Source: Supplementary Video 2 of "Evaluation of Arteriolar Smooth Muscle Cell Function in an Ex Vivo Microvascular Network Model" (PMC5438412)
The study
The authors excise thin mesentery tissue from adult male Wistar rats, keep its microvascular network intact outside the body, and test how the vessels respond to vasoactive agents, either freshly harvested (Day 0) or after three days in culture. There is no blood flow or pressure in the excised tissue.

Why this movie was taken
It is an example of a freshly harvested (Day 0) tissue exposed topically to 50 mM KCl, an agent that acts without a specific receptor and is used to test the reactivity of excised vessels. Single greyscale panel, 10X objective. The signal is FITC-conjugated BSI-lectin, which labels endothelial cells of blood and lymphatic vessels. A = arteriole, V = venule. Printed labels read "Before" and later "50mM KCl, 5 min"; arrows are added along the arteriole by the authors. Recorded at 2 frames per second over a 5-minute period and sped up to 30 frames per second; many frames in the file are repeats, so the exact time per frame is unsure. No scale bar.

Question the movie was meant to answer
Does the diameter of the arteriole or venule change during exposure to KCl, and if so, when and where along the vessel?

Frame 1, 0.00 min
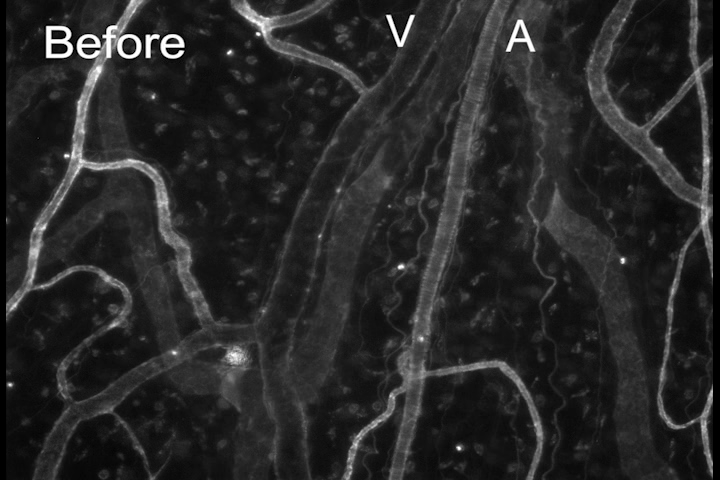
This is a living piece of rat mesentery, with its microvascular tree still connected but no blood flow or pressure. The lectin outlines endothelium, so a vessel's calibre is read from its labelled wall. The arteriole (A) is nearly straight and crossed by fine transverse bands, which probably reflect smooth muscle cells wrapped around the tube, either labelled themselves or imprinted on the endothelium. The venule (V) is wider and dimmer and lacks this regular banding, as expected of a wall with sparser muscle. Narrow, bright capillaries branch between them, and the broad, faint, partly blunt-ended channels are probably lymphatics. The scattered labelled cells between vessels are probably macrophages or other interstitial cells.

In the body, arteriolar muscle sets resistance by shortening around the lumen. High KCl is known to depolarize that muscle directly, opening voltage-gated calcium channels; calcium then activates myosin through calmodulin and myosin light-chain kinase. The test is therefore whether freshly excised muscle can still contract, without needing a receptor.

Before KCl, the arteriole has an open, fairly even calibre with no focal constriction, which gives the baseline. With no pressure to distend the wall, this width does not reveal its normal tone in the body.

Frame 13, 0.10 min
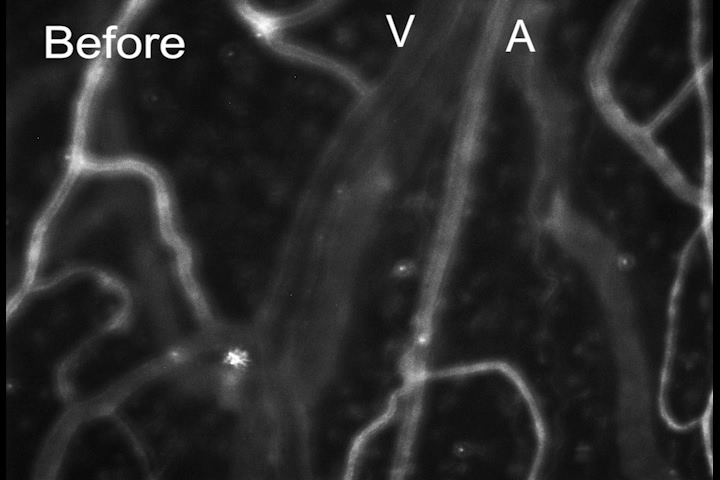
The vessels show no contractile response yet: the arteriole, venule and capillaries hold their calibre to within a few percent while they stay sharp, and the arteriole shows no rhythmic narrowing. Arterioles under pressure often show vasomotion, driven by cyclic calcium release and membrane depolarization in their muscle. Its absence would fit an unpressurized wall with little myogenic drive, but this stretch lasts only seconds, so it is weak evidence. It does give a sharp resting reference for everything that follows.

At the end, the whole network loses focus at once, so the broader, softer walls are not dilation. Capillaries, which lack a muscle coat, blur along with the arteriole, and branch points stay in place, so the tissue has probably shifted in depth rather than contracted. Adding the KCl solution could cause this, although the label still reads "Before". The arteriole's transverse bands also disappear in the blur, which says nothing about its muscle; calibre is hard to judge until the walls are sharp again.

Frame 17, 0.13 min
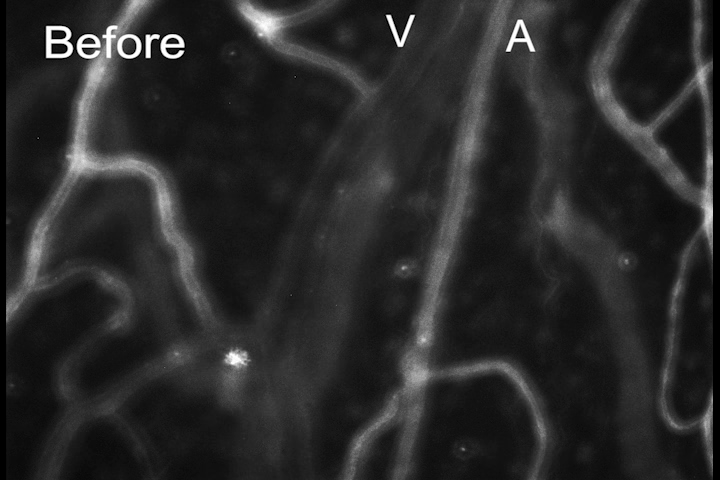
The arteriole may be starting to contract, but blur keeps this uncertain. The capillaries, which lack a smooth muscle coat, look wider as focus worsens, whereas the arteriole between its upper part and the side branch does not widen with them and looks slightly slimmer. Blur alone should broaden both, so early shortening of the arteriolar muscle is a plausible reason; a different depth of the two vessels is another. No local pinch can be seen. The venule's edges have faded too far to read its calibre, and this fading is not loss of endothelium. The branch points hold their places, so no contracting segment is visibly pulling on the network.

The label still says "Before", but the moment KCl arrives is not visible, and the solution may reach the tissue before the label changes. Mesentery is thin enough that potassium should diffuse to the muscle within seconds to tens of seconds. A depolarized arteriole should then narrow between its labelled walls while the capillaries largely keep their width. That contrast is the one to watch for.

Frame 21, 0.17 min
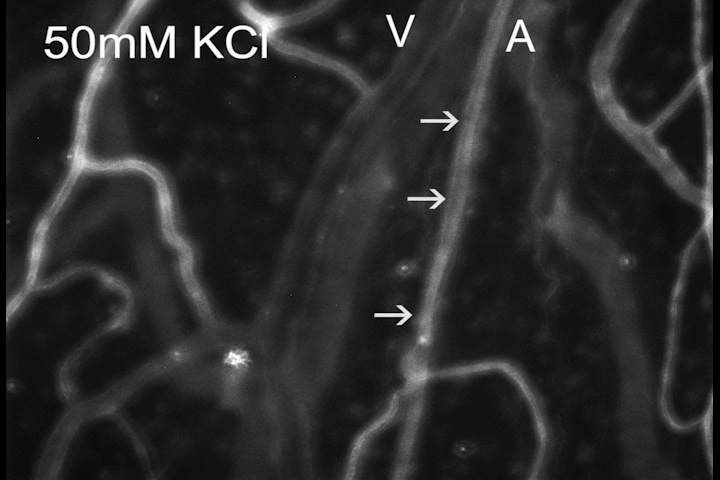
The arteriole is contracting. As the label changes to 50 mM KCl, the stretch between the middle and lowest arrows is already narrower than it was when sharp before KCl, by roughly a sixth, even though the tissue is still out of focus. Blur widens vessels, and the neighbouring capillaries, which lack a smooth muscle coat, still look wider than at baseline, so focus cannot explain an arteriole that has become slimmer. The upper arteriole has slimmed less. The arrows show where the authors want us to look and are not themselves evidence of constriction.

The venule's edges and lengthwise wall lines begin to reappear along the same course, so it had blurred rather than lost endothelium, but its walls are still too soft to reveal a small change in width.

With 50 mM potassium outside, arteriolar muscle should depolarize to roughly −25 to −30 mV, enough to open L-type calcium channels. Calcium entry and myosin phosphorylation can build force within seconds, so contraction this early is plausible, though the exact time of exposure is uncertain.

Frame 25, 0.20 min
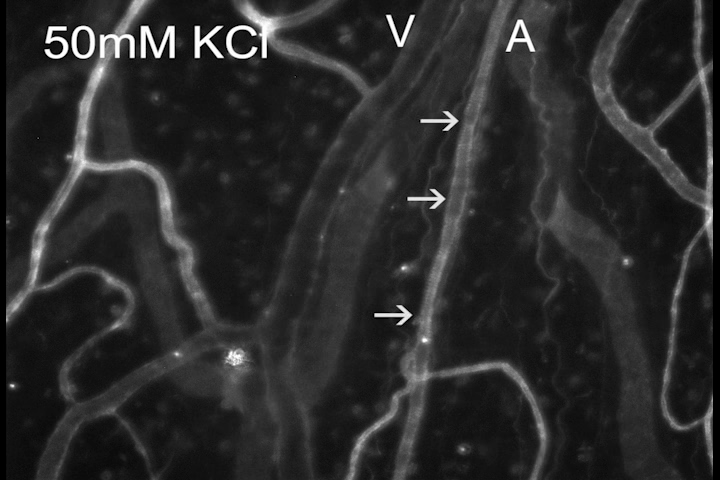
The arteriole has contracted quickly and unevenly under KCl. Between the middle and lowest arrows it is now about a third narrower than before KCl, ending upstream in a fairly abrupt shoulder below the middle arrow, whereas the tube at and above that arrow has slimmed only by about a tenth. The capillaries have almost returned to their original width as focus recovers, so the difference belongs to the arteriole and its muscle. Its line and branch points are unchanged. The venule may also be responding, since its middle part is slightly narrower than at the start, but by only about 6%. The lymphatic channels show no inward movement.

Thin, wavy fibres reappear beside the arteriole and along the neighbouring lymphatic. They are too fine and tortuous to be ordinary capillaries here and are probably nerve fibres, since the related isolectin B4 is known to bind sensory axons (PMC7844288); connective-tissue fibres are an alternative. If they are nerves, KCl would depolarize them too, and transmitter they release could add to or oppose its direct effect on muscle.

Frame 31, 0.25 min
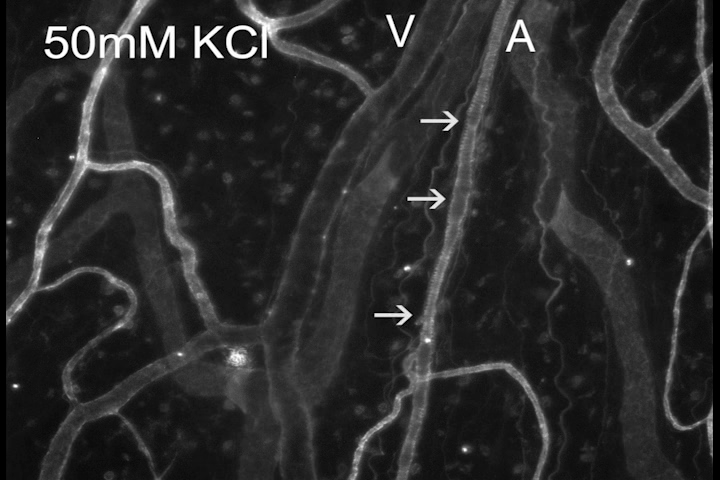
The arteriole's early contraction is now seen with sharp walls. The stretch between the middle and lowest arrows is about a third narrower than before KCl, the stretch beside the lowest arrow about a quarter, and the tube above the middle arrow and below the side branch about 15%; only the part around the middle arrow keeps most of its width. The muscle-free capillaries are within about a tenth of their starting width, so focus cannot account for this. The closely spaced transverse bands keep the same spacing along the vessel, so the wall has shortened around the tube rather than along it, as expected of circumferentially wrapped muscle.

Most of the narrowing was reached before this interval, and within it the upper arteriole slims a little further. The response is therefore fast in one stretch and slower in its neighbours, although all of them lie in the same bath; muscle coverage, excitability or local exposure may differ. The network drifts together, so no vessel is visibly pulling on its neighbours. The venule remains only slightly narrower than at the start, and the lymphatics, now crossed by faint lines that are probably endothelial cell borders, do not narrow.

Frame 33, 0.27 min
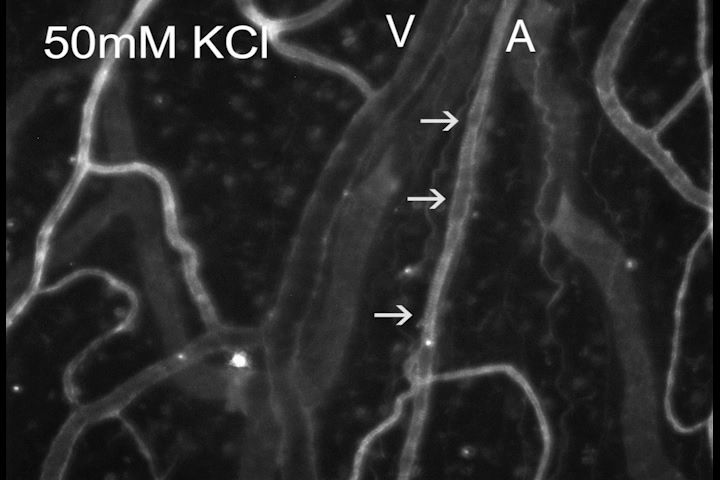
The arteriole holds its contraction. While its wall is sharp, the narrow stretch between the middle and lowest arrows stays about a third below its starting width, with no further narrowing or reopening. The transverse bands then soften, but so do both walls of the muscle-free capillaries, the lymphatic cell borders and the fine, probably neural, fibres, so this is a shift in depth and not muscle relaxing. The tissue also jolts slightly as a whole. The venule shows no further inward movement.

The granular labelled cell beside the venular branch, possibly a mast cell or macrophage, abruptly loses its granular texture and becomes one bright body. Blur is a poor explanation by itself, because its granules stayed visible through earlier blur at least as strong. It could have been displaced or reoriented in the jolt, or changed shape or released contents; a saturated signal limits the reading.

Without blood pressure pushing outward, shortening muscle meets little opposing load, which could help it stay narrowed with modest force.

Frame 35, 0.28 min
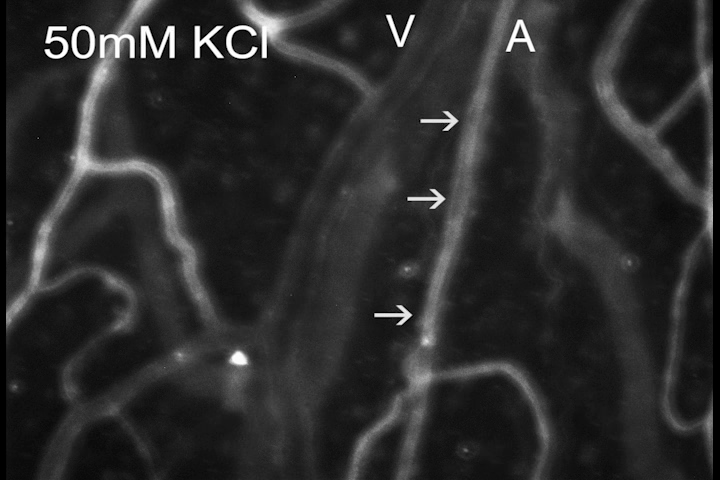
The arteriole shows no new contraction or relaxation. It keeps its course and branch points while its transverse bands fade, but the capillaries, venule, lymphatics and fine, probably neural fibres blur with it. Sharp cells in the interstitium spread into small rings, the sign of a depth shift across the tissue rather than a response of any one vessel. The arteriole's broader, softer wall is therefore not evidence that it is dilating; even blurred, the stretch above the lowest arrow is narrower than it was when sharp before KCl.

The capillaries serve as the control here, with one caution: they lack a muscle coat but can carry pericytes, and in other tissues depolarization can make these contract. No such pinch appears, since the capillary loop beside the venular branch keeps its bends and uneven calibre as both its walls soften. While KCl remains, steady depolarization should keep calcium entering arteriolar muscle, which fits a contraction that outlasts this blur.

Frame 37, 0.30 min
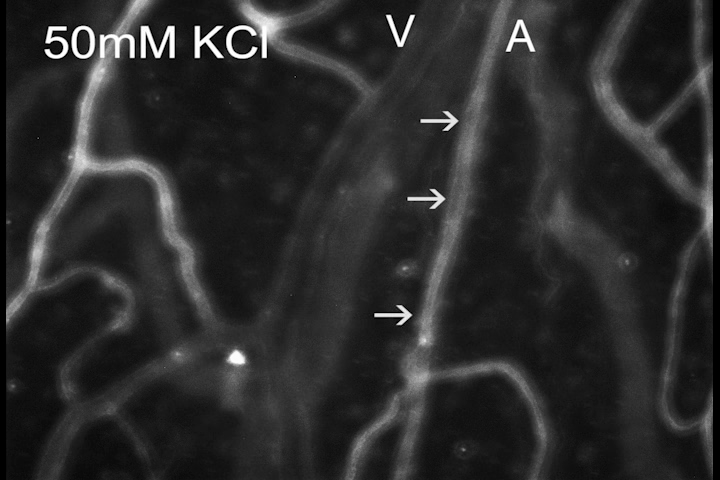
The arteriole shows no new contraction or relaxation. The network is still out of focus, yet the stretch above the lowest arrow remains narrower than its sharp width before KCl, while the blurred capillaries look wider than theirs. That fits a contraction being held by steady depolarization. The transverse bands are too soft to follow.

The muscle-free capillaries keep their bends and local swellings at the same points along the vessels. These swellings are probably endothelial nuclei or pericyte bodies bulging the wall, rather than new constrictions between them, so there is no sign of pericyte contraction.

Arteriole, capillaries and interstitial cells all shift sideways together by a similar small amount. The whole tissue has therefore drifted, whereas a contracting vessel would more likely pull unevenly on its neighbours. The venule is too blurred to show a small change in width.

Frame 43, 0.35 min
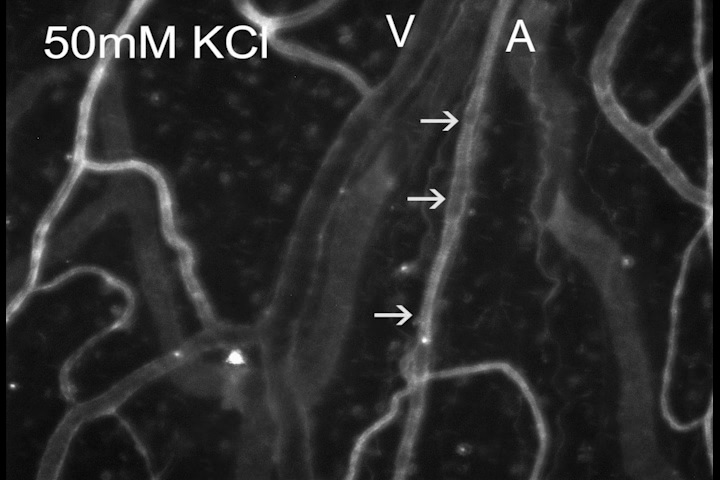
The arteriole is still contracted as its walls begin to sharpen. Between the middle and lowest arrows it is again about a third narrower than before KCl, the same as before the blur, while the tube around the middle arrow stays close to its starting width and the part above it is only moderately slimmer. The baseline tube tapered smoothly, so this stepped shape reflects muscle shortening sooner or more strongly in one stretch than in its neighbours. The slimming seen late in the interval is mostly focus returning, because capillaries slim and interstitial cells become compact too; what counts is that the arteriole returns to a much smaller width while the capillaries return to nearly their original one.

The venule regains its edges and lengthwise wall lines, still too soft to measure finely. The broad, blunt-ended channels beneath the capillaries keep their width. If they are initial lymphatics, this is expected, because those vessels generally lack the contractile muscle of collecting lymphatics. The wavy, probably neural fibres reappear along their earlier courses, so nearby tissue has not visibly been pulled.

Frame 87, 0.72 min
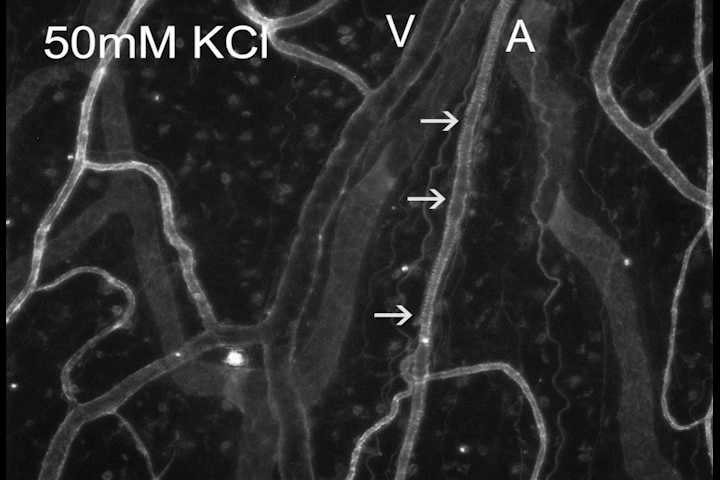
The contraction spreads to slower vessel segments. With focus back early on, the narrow stretch between the middle and lowest arrows holds at about a third below its starting width, while the arteriole above the middle arrow keeps slimming, from roughly 15% to about 28% below baseline, and the part below the side branch slims too. The tube around the middle arrow is the slowest and remains the fullest.

The venule now contracts as well. Its two wall lines move together, most strongly midway along, where the width falls to about 70% of its starting value, and by roughly 10–15% nearer the branch point and in the limb below it. It lags the fastest arteriolar stretch, which may reflect sparser or slower muscle. The lymphatics and most capillaries keep their widths in the same sharp frames, so this is not focus or a general shrinkage of the tissue. The side branch widens slightly near its origin on the arteriole; fluid squeezed out of the narrowing arteriole could do this, but the change is small.

Sustained narrowing fits steady depolarization keeping calcium channels open, with Rho-kinase restraint of myosin phosphatase, known to support the lasting phase of potassium contraction in rat tail artery (PMC11959149).

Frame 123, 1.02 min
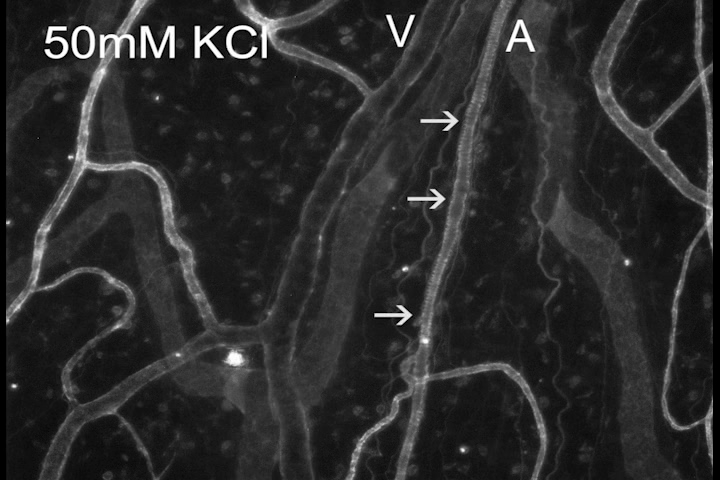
The arteriole keeps contracting, slowly and only in its slower segments. Above the middle arrow it slims from about 28% to about 32% below its starting width, around the middle arrow from about 5% to 9%, and below the side branch to about 28%. The stretch between the middle and lowest arrows does not change further, as if its muscle had finished shortening early. Focus is steady and the transverse bands stay sharp, so these small changes are readable; they are easy to miss by eye because no segment pinches or pulses.

The venule holds near its narrowest midway along, about 70% of its starting width, and its limb below the branch point narrows only slightly further. The lymphatics and most capillaries hold their widths and courses, so there is no pericyte-like pinch.

The muscle coat therefore does not act as one unit. A fast rise followed by a slow creep fits continued calcium entry and sensitization during depolarization, and without blood pressure there is little force to stretch the wall back open.

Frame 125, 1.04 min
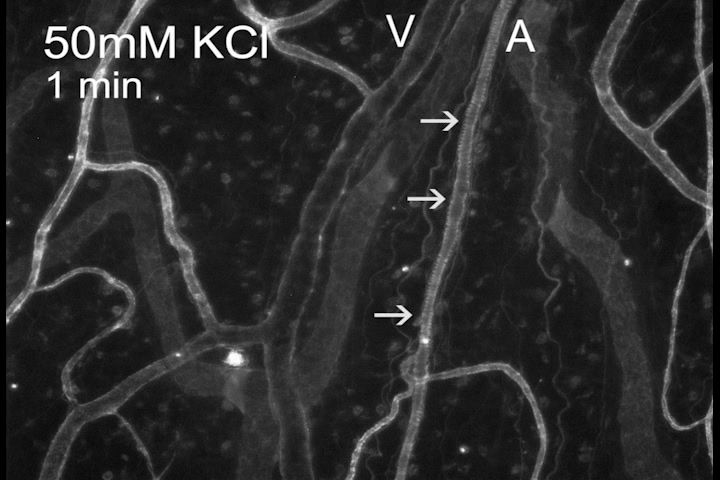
The network did not visibly change over this moment: the arteriole keeps its narrow stretch between the middle and lowest arrows, its fuller part around the middle arrow and its crisp transverse bands, while the venule, capillaries and lymphatics hold their widths and courses.

What is new is the authors' "1 min" label, which presumably counts time in KCl and dates the response. By a minute, arteriolar muscle has narrowed the vessel by about 30% along much of the arrowed stretch, but by only about a tenth at the middle arrow, and the venule has narrowed too. By then potassium should have diffused through tissue this thin, so simple diffusion delay is an unlikely reason for the lagging segment. A locally sparser, less excitable or stiffer muscle coat is more probable. Because both vessels are sharp at a labelled time, this view is also a useful reference for the slower phase.

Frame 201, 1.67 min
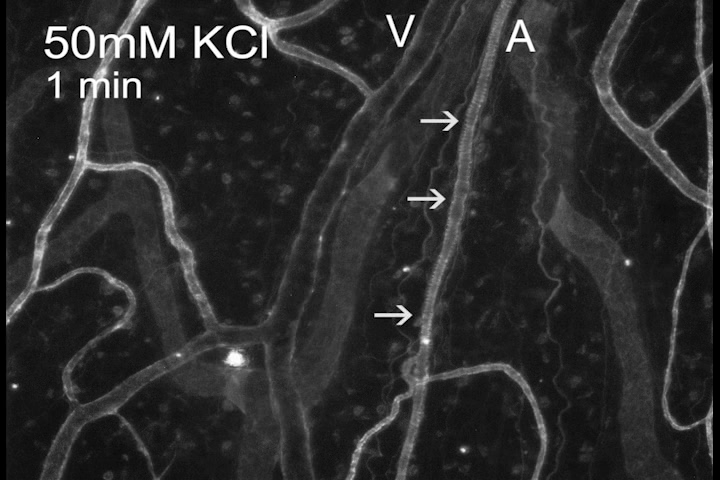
The arteriole continues its slow contraction. Above the middle arrow it goes from about 32% to 37% below its starting width, and the lagging tube around that arrow from about 9% to 19%, so the bulge there is beginning to close. The stretch between the middle and lowest arrows is steady at about two-thirds of its original width, and the part below the side branch levels off at a similar value. The movement is smooth, without pinches or pulses, and too slow to catch by eye over a few frames.

The venule behaves differently along its length. The limb below the branch point keeps narrowing, to about 16% below its start, while the middle part stops narrowing. The lymphatics and the capillary loop beside the venular branch keep their calibres, so there is still no sign of pericyte contraction.

Bath potassium should reach the whole vessel, so the lag around the middle arrow probably reflects local differences in muscle coverage, excitability or wall stiffness. Because that part is now following the rest, it was slow to respond and not simply a naturally wide, inert segment.

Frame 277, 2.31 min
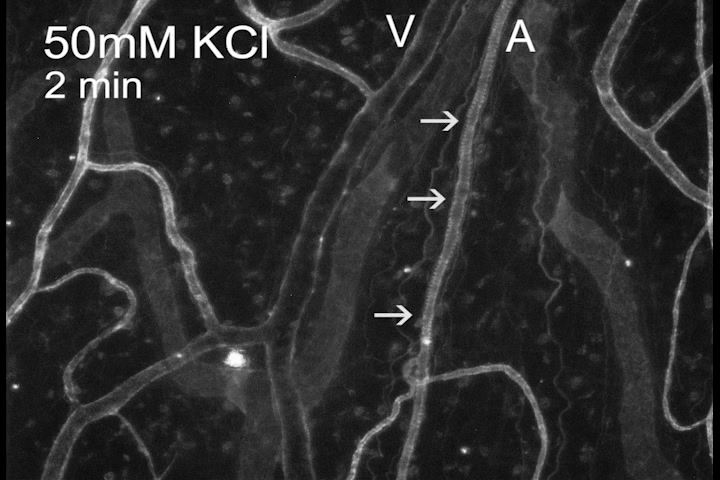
The arteriole is still narrowing as the authors' label reaches "2 min". Above the middle arrow it is now about 43% below its starting width, and around the middle arrow about a quarter below, while the stretch between the middle and lowest arrows has essentially stopped at a little over a third. The differences along the tube are therefore shrinking as the slower muscle catches up.

The venular limb below the branch point narrows further, to about a fifth below its start, but the middle part of the venule, which contracted most strongly, begins to widen very slightly. The lymphatics keep their calibres, and the capillaries beside the venular branch keep every bend and swelling, so there is again no pericyte-like pinch.

Sustained depolarization partly inactivates L-type calcium channels, and potassium contraction in rat tail artery rises fast and then declines to a steady level (PMC11959149). The venule's slight give would fit such a decline. The arteriole instead keeps gaining, so its calcium entry and sensitization are apparently still sufficient to shorten muscle against little load.

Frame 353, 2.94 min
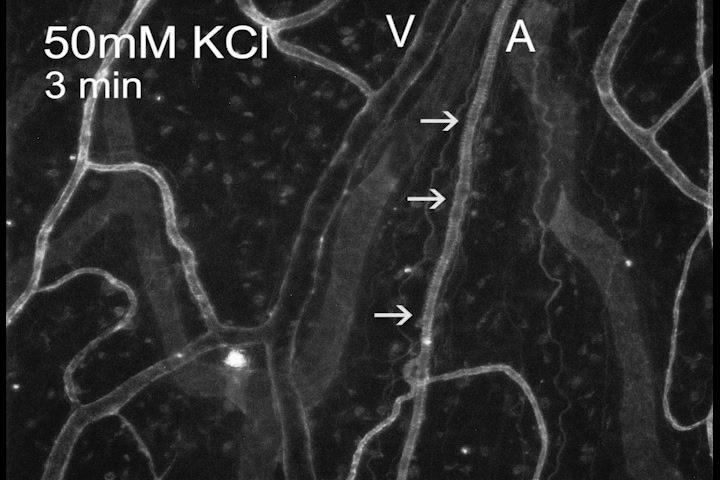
The arteriole goes on contracting slowly into the authors' "3 min". The tube around the middle arrow, the last to respond, is now about a third below its starting width, the part just below it nearly 30%, and the part above it about 45%. The stretch that contracted first does not change. The vessel is becoming more even as the lagging muscle closes the remaining bulge. The venular limb below the branch point is about a fifth narrower than at the start and nearly steady, while the middle of the venule reopens a little further. The lymphatics and capillaries keep their widths.

The absence of arteriolar relaxation has a plausible cause. At 50 mM outside potassium, the potassium equilibrium potential itself sits near −25 to −30 mV, so opening potassium channels, a common way for endothelium to relax arteriolar muscle, could not repolarize the cells much. The shortened muscle would lack that brake, though nitric oxide could still relax it by other routes.

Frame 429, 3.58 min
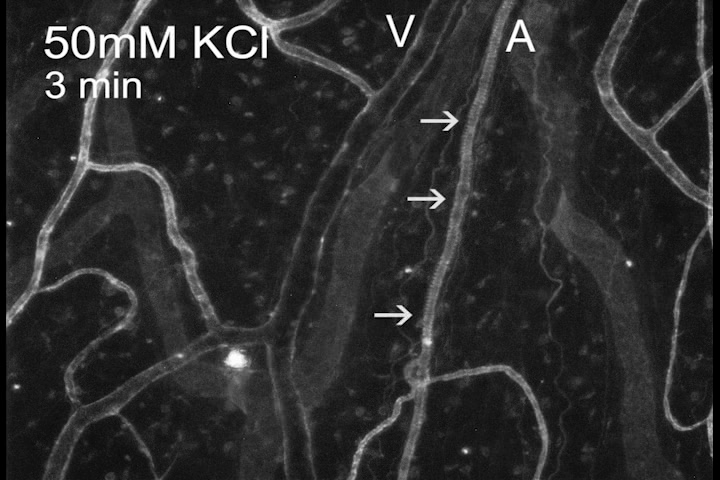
The arteriole narrows a little further in its late segments. Above the middle arrow it nears half its starting width, and around and just below that arrow it is about 33–37% narrower, while the first-contracted stretch between the middle and lowest arrows stays put. No pinch, reopening or pulse appears. The venular limb below the branch point slims slightly more, to about a quarter below its start, and the middle of the venule stays partly reopened but still clearly narrower than before KCl. The lymphatics do not narrow, and the capillaries beside the venular branch keep the same calibre, bends and swellings.

The steady capillaries also speak to a possible side effect. If KCl was added without lowering sodium, the bath would be hyperosmotic and could draw water from cells, whereas swapping potassium for sodium can make some cells swell. Neither effect is evident in the capillary walls, so osmotic shrinkage of the whole tissue is a poor explanation for narrowing limited to the arteriole and venule.

